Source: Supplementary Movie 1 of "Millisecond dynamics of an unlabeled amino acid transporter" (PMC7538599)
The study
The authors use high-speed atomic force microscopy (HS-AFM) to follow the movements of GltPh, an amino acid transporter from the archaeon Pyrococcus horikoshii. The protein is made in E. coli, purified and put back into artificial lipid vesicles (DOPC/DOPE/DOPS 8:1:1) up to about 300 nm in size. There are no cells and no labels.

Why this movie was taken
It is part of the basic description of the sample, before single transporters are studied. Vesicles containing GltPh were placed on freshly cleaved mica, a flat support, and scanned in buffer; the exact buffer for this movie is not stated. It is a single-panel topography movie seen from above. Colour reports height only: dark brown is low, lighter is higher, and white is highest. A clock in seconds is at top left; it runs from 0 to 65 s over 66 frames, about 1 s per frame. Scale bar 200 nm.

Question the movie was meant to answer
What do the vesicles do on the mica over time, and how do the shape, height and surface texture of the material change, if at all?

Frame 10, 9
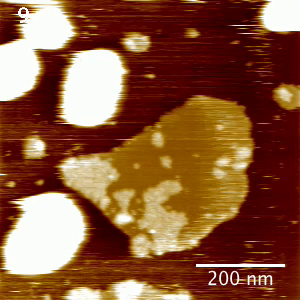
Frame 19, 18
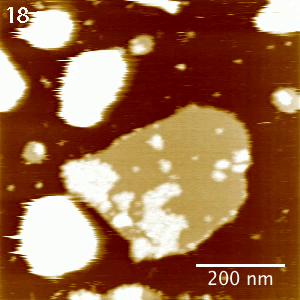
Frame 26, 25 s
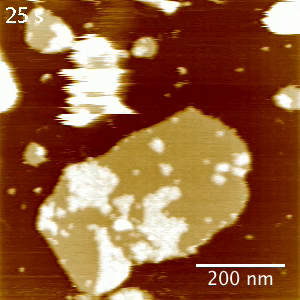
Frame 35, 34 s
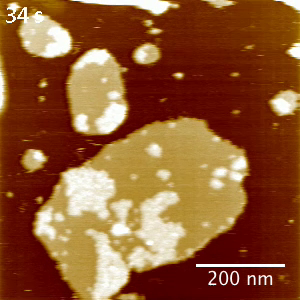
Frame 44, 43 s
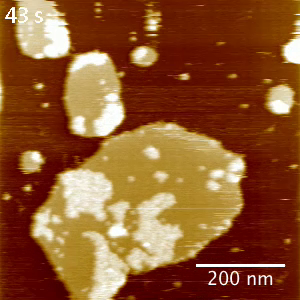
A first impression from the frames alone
Plateaus behave like a solid: non-round shapes persist while surrounding lipid flows. Seen: concave, necked and wedge-shaped domains keep their outlines for tens of seconds and do not round or coalesce, even when the lipid around them is redrawn by mergers. Fresh domains rearrange for only a few seconds after rupture. Known: a liquid domain with line tension would round. Inference: the plateaus are probably tightly packed GltPh in a solid-like or mica-pinned state, rather than a liquid protein-rich phase. The background does not say why the protein segregates.

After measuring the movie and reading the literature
Packed transporter islands stay put while lipid flows
After vesicles burst on mica, the larger islands packed with the GltPh transporter kept their often irregular shapes for about 20 to 40 seconds while nearby lipid edges moved and merged, but the movies cannot tell whether the protein is solid, held by the mica, or both.

When GltPh vesicles burst on mica they leave a thin lipid sheet carrying taller, protein-packed plateaus. The first reader saw that irregular plateaus do not round up and proposed that they are solid or pinned by the mica. What decides between those causes (a softer support, minutes of imaging, trimer resolution of these same plateaus) cannot be tested in the files, so cause stays open.

The evidence against comes first. In frames 8-21 domain A changes outline and area, one lobe closes onto the L domain, and the merger at frames 21-22 remodels A's edge. Part of A's apparent 8 nm shift is probably scan distortion, since a mica-bound body shifts 5.7 nm too. Early plateaus are therefore not rigid, and 'never coalesce' is too strong.

Afterwards the shapes hold. In a census of frames 48-66, 8 of 8 plateaus above 1,500 nm2 keep their outlines (overlap 0.86-0.96), and 0 of 4 clearly concave ones rounds noticeably. Small islands are poorly resolved: 4 of 9 reach 0.83. One group that the threshold joined does remain four separate bodies from frame 14 to 66. The same tracking does see lipid move: one edge recedes about 105 nm and a bridge fills. In Movie 2 one notched plateau keeps its shape while its own lipid sheet rounds from 0.66 to 0.87; a second patch there could not be segmented reliably.

Fine texture inside 3 of 3 plateaus persists for 18 s, which argues against free exchange of trimers. Plateaus in three separate sheets and a mica-bound body keep their relative positions within about 3.5 nm after frame 27. Free solid rafts should wander, so I infer that the support holds them. But then neither fixed texture nor fixed shape shows that the protein itself is solid. I favour dense packing plus pinning (about 55%), with pinning alone (25%) and a slow liquid (12%) still possible.

The source paper anticipates much of this: densely packed domains, fluid lipid, and dense packing that prevents trimer rotation and diffusion over tens of seconds (Figs 1-3). Fig. S2a, which shows this movie, could not be displayed. The nearest other paper opened, PMC12412613, measures contour stability of FocA clusters on mica: stable in E. coli lipid, mobile in DOPC-rich lipid. What remains new is modest: a measured lack of rounding of concave GltPh plateaus in 80% DOPC.

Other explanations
(1) Mica pinning alone, no intrinsic solidity: about 25%. For: three sheets and a mica-bound body move together, even small islands stay put and separate. Against: nothing measured here.
(2) Very slow liquid-like protein phase on the support: about 12%. For: lobe closure, early settling, slight wedge rounding. Against: 0 of 4 concave plateaus rounds by more than 0.04 in frames 48-66, texture fixed over 18 s. The movie is too short to exclude it.
(3) Intrinsic solid without pinning: about 5%. Against: free rafts should move relative to each other; they do not.
(4) Display, codec or registration artefact: about 2%. The same pipeline detects lipid motion and mica decorrelation. It does limit small islands and the saturated frames 14-45.
(5) Second lipid layer rather than protein: about 1%. Plateau 7.7 nm against bilayer 4.5 nm; trimers resolved in the paper's high-resolution patch.

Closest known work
PMC7538599 (source, opened): packed domains, fluid lipid, arrested trimers. Not found there: outline or relaxation analysis.
PMC12412613 (nearest other paper; passages opened): FocA/GlpF clusters in supported bilayers on mica by HS-AFM, with contour fluctuation, edge velocity and line tension. Same: clusters stay overall stable while lipid fuses around them; minimal contour fluctuation in 100% E. coli lipid. Differs: clusters generally circular; empty vesicles added to make a continuous bilayer; mobile or dissociating in DOPC-rich lipid.
PMC7368039 (abstract opening only): carbon nanotube porins diffuse in DOPC-containing bilayers.
PMC6957514 (abstract opening only): annexin-V-induced lipid phase transition, a surface-bound protein.
LEFT AS NEW: only the measurement that concave GltPh plateaus do not round over 18-40 s in 80% DOPC while the lipid edge moves.

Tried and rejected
First segmentation against frame 36 mixed display scalings and gave IoU 0.73-0.89 for frames 47-66; it crashed on the wedge and was replaced by per-epoch analysis. Two scripts returned nothing. First texture controls held islands or the moving edge; in a check 'lipid a' still holds an island and is excluded, and 'lipid c' is weakly above null (0.44 falling to 0.23). Late hourglass circularity in a check (0.83->0.42, sd 0.20) is a segmentation failure; the a check mask gives 0.43->0.44. Island I2 fell to IoU 0.71 in frames 27-44: at about 500-700 nm2 this is threshold-sensitive and unresolved, not evidence of stability. Movie 2 frame 48 patch area is a segmentation leak.

